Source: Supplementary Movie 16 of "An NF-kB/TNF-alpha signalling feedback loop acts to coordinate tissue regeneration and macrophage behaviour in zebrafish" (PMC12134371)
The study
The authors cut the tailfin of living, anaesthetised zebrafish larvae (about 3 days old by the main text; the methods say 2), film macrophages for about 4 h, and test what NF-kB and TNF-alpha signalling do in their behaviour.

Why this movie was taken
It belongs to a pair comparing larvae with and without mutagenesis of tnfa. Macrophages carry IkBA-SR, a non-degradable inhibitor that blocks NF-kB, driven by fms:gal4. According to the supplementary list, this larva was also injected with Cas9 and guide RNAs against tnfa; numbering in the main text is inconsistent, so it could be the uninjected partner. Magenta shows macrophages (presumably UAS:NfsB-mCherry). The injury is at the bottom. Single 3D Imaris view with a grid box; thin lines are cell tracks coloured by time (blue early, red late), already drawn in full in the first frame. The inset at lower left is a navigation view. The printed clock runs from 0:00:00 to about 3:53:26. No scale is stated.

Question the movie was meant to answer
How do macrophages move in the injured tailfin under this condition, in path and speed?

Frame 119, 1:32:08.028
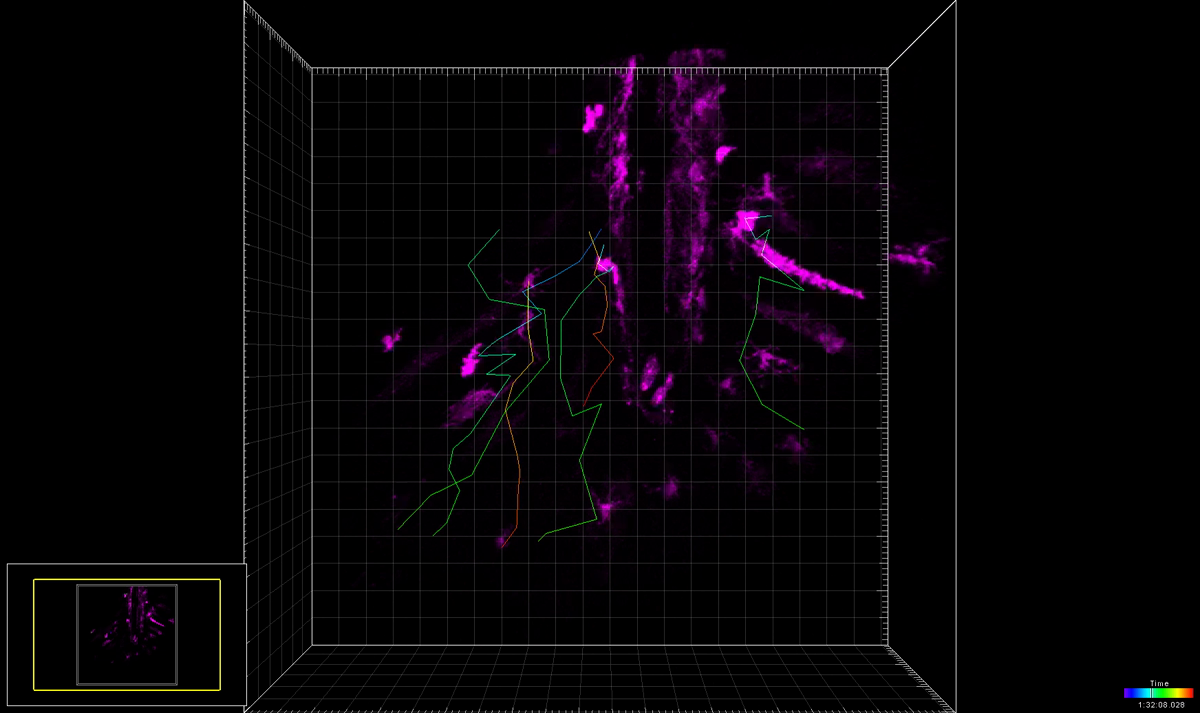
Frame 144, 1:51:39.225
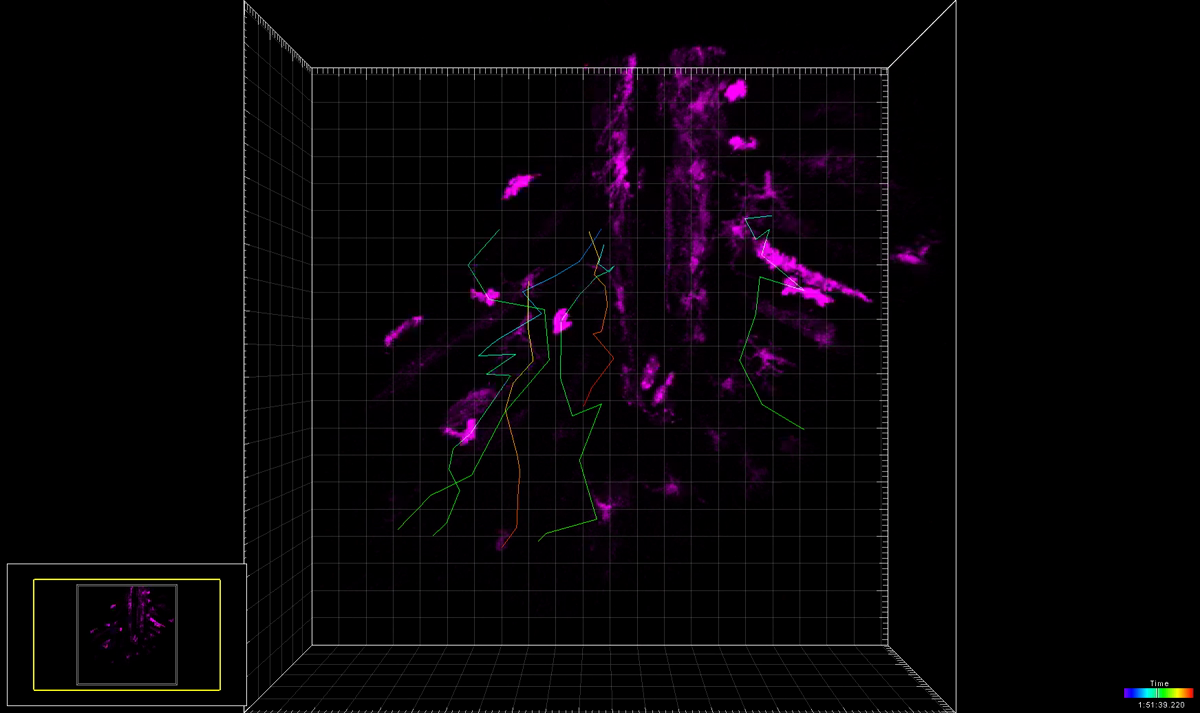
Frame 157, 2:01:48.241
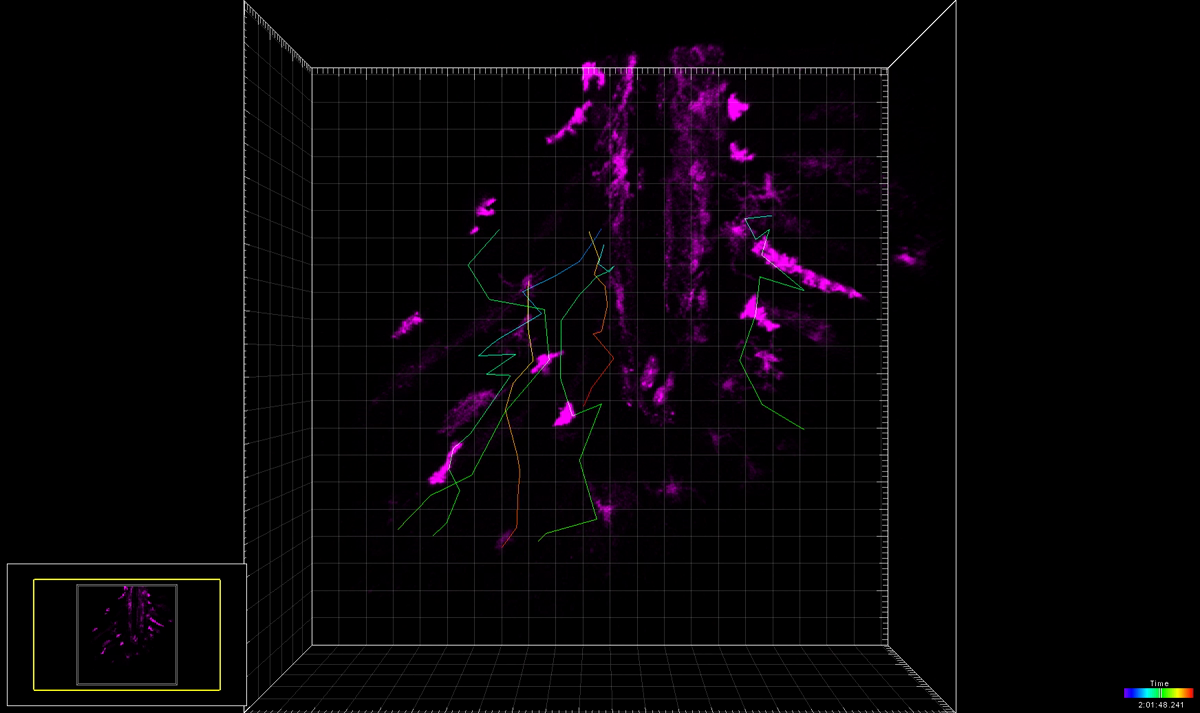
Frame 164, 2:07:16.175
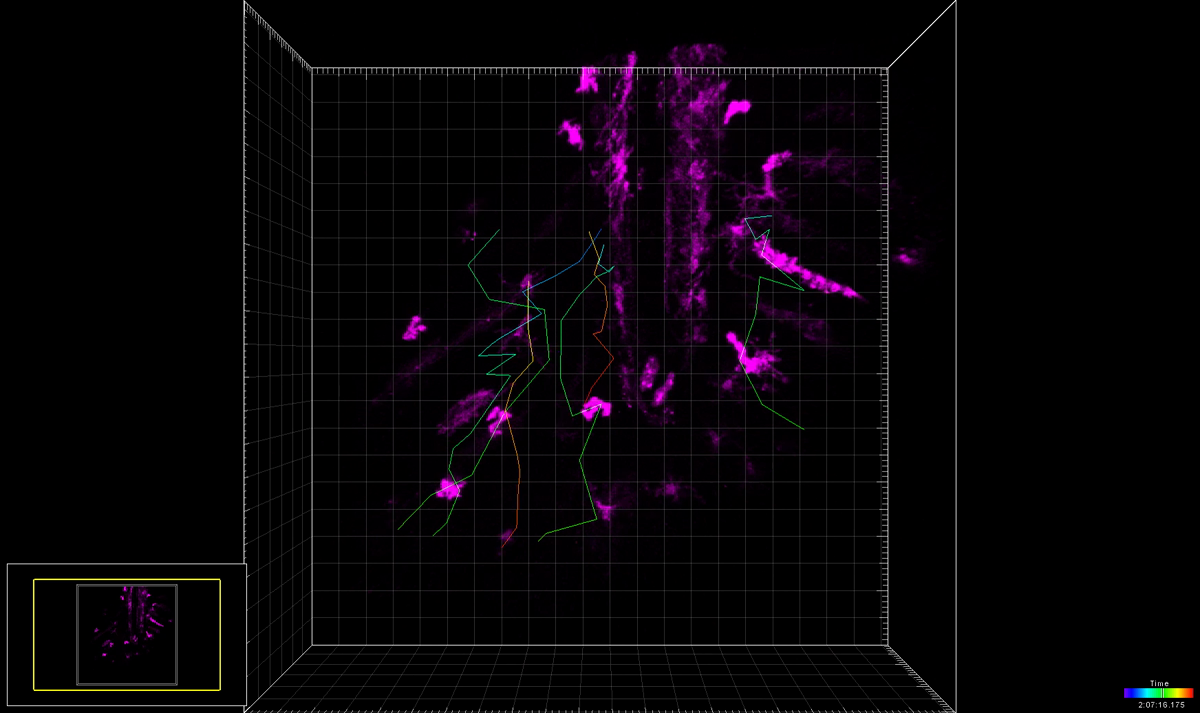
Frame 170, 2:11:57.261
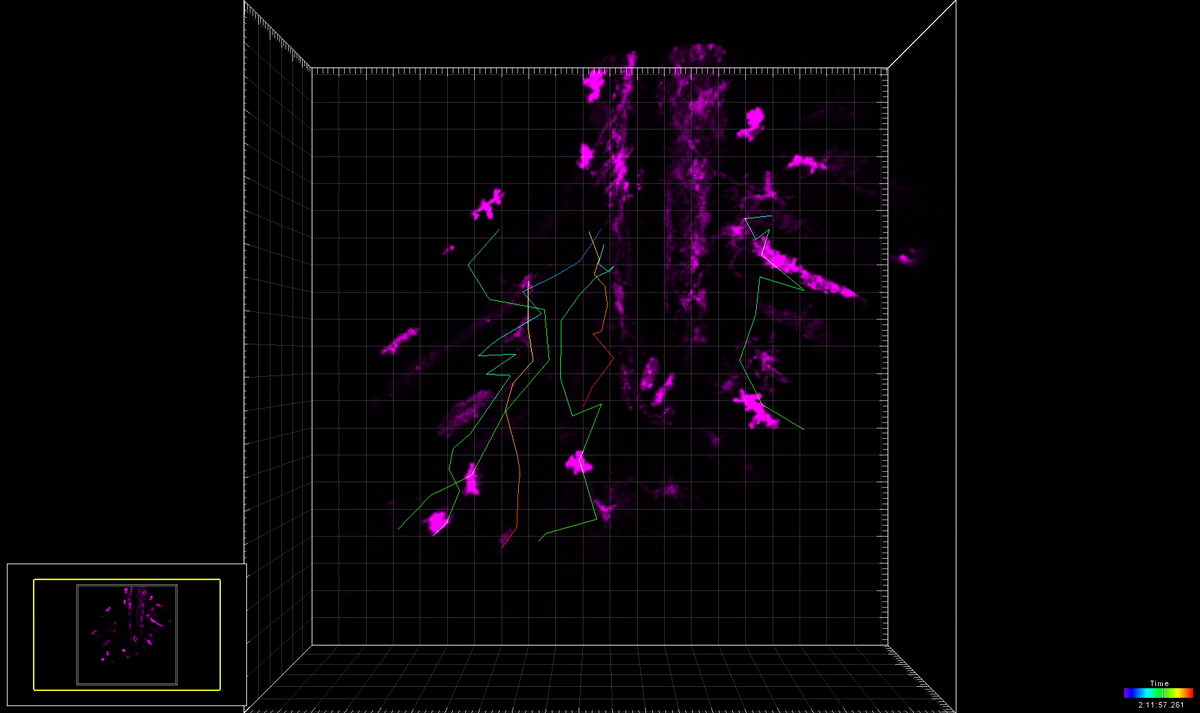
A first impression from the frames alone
Four migrating macrophages pass the same stationary branched cell, which acts like a waypoint. The first leader lingers at this cell at about 1:07-1:20. The overtaking cell, coming from the outer fin, crosses back toward the trunk to reach about the same spot at about 2:00, then turns woundward. In the second wave, the front cell passes about one grid square away at 2:52-3:00, and the forked follower overlaps it at about 3:00-3:03. The overtaking cell's detour is the strongest point, because a direct woundward path would not go there. On the other flank, the leader and its follower both visit a branched resident cell and then leave. The macrophages may be sampling a resident cell, reading a local relay cue, or following a shared tissue passage or nerve. A chance crossing of a narrow route is also possible.

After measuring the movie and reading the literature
Macrophages pass faint branched cells without clear attraction
In one cut fish tail, four of seven migrating macrophages passed close to two faint branched cells, but position tests found about as many close passes elsewhere on that side of the fin, so there is no good evidence that the branched cells guide them.

Four of seven macrophages tracked on one flank of one cut tailfin pass within 1 to 17 pixels of the structure the first reader chose; three stay 30 pixels or more away. That part is seen. The structure, however, is two dim branched bodies, and the lower one shifts about 23 micrometres woundward, starting before the first macrophage arrives. The leader keeps its normal pace beside them apart from one short step.

Three things could not be tested: depth, what the branched bodies are, and what causes the route. The view is a single rendering without raw stacks.

The tests that could be run mostly go against a waypoint. Shuffling each cell's own steps predicts three close passes within 25 pixels against four seen (p=0.31), and no other radius did better than p=0.23. Moving the bodies elsewhere on the flank gives as many or more passes at 29 to 54% of positions. The busiest point, with five tracks, lies beside the bodies. The shuffle test detected forced convergence, so it is not blind. Cells did not slow near the bodies (p=0.37).

One measurement goes the other way. Headings point toward the bodies more than in shuffled tracks (0.24 against 0.09, p=0.009). But 31% of displaced positions score as high, and shifting the bodies 10 to 60 pixels outward leaves the score almost unchanged, so the bias belongs to the general direction of travel rather than to these cells. The overtaking cell, offered as the strongest case, averages zero. Its inward turn is real but starts about 46 micrometres away.

A shared route is plausible but also unproven. A hub this busy appears somewhere in 52% of shuffled sets. In S15 macrophages crowd one strip with no static cell visible at display level, though some of that is slow cells sitting still. In S18, five static bodies got one to three visits each, close to control points, although two had longer occupancy.

I conclude that the branched bodies are probably bystanders (about 85%), with waypoint guidance at about 8% and seven cells too few to exclude a weak effect. The driver is a csf1ra Gal4 and csf1ra also serves xanthophores, so the bodies may be pigment-lineage cells; this is inferred.

Fig 6C draws these converging tracks without comment, and Supplementary Fig 10 plots only speed and straightness. The nearest paper opened, PMC6413720, compares macrophage populations migrating to the same wound. No supported new finding remains.

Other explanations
1. Bodies attract or inform macrophages (waypoint), about 8%. For: 4 of 7 close passes, heading bias over shuffle (p=0.009), the detour. Against: contact counts ordinary under both controls, heading bias not specific to the bodies' position, no dwell, overtaker cosine 0.00, no clear excess in S18.
2. Shared tissue route, about 50% (within the bystander reading). For: p=0.02 at a spot chosen after looking, heading structure above shuffle, and a concentrated strip in S15 (21 of about 48 time points at (524,320), 0-5 at most outer points). Against: hub size is ordinary (p=0.52), and part of S15's count is slow cells sitting there (25-29 time points but only 3 visits at y=380).
3. Coincident paths without a special route, about 35%. For: a check, p=0.52. Against: the items above.
4. Something else, about 7%, such as a hidden structure attracting cells.
Depth separation could add to any of these and cannot be tested in one rendered view. The static bodies may be pigment-lineage cells: the driver is a csf1ra BAC Gal4, and csf1ra is needed by xanthophores. This identity is inferred.

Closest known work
Nearest, PMC6413720 (opened by keyword): peripheral tissue-resident and haematopoietic-tissue macrophages migrate differently to a larval tail cut. Same tissue and wound; the passages read do not treat contact with static cells.
PMC7479939 (opened by keyword): skin-resident macrophages approach xanthoblasts and carry airineme vesicles. Possibly the same cell pair; differs in being pigment signalling, not wound navigation.
PMC10997200 (opened by keyword): csf1ra reporter marks xanthophores; bears on identity only.
PMC5805328 and PMC8484481 (abstract openings only): physical fibres as guides for fin mesenchyme and endothelial cells.
Nothing is left as new that the tests support; the waypoint idea itself was not found in print in these limited searches.

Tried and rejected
Dwell: no slowing. Leader dragging the lower body: movement starts earlier; the moment of contact is masked by overlap. Debris left by the leader: the new lower signal fits the relocating body. Artefact of repeated frames: one frame per acquisition was used. First S18 mask excluded bright static regions, so it could not test visits; replaced in a check. S18 per body: visits 1, 2, 2, 2, 3, with 93, 58, 45, 45 and 23% of control points reaching as many; two bodies had longer motile occupancy (8 and 6 time points against a median of 2), a result that leans the other way and could include the bodies' own brightening. S14 too crowded. S15 is dimmer, has blank frames (170-175, 199-203), and its zero static background is at display level, so faint cells could be hidden.

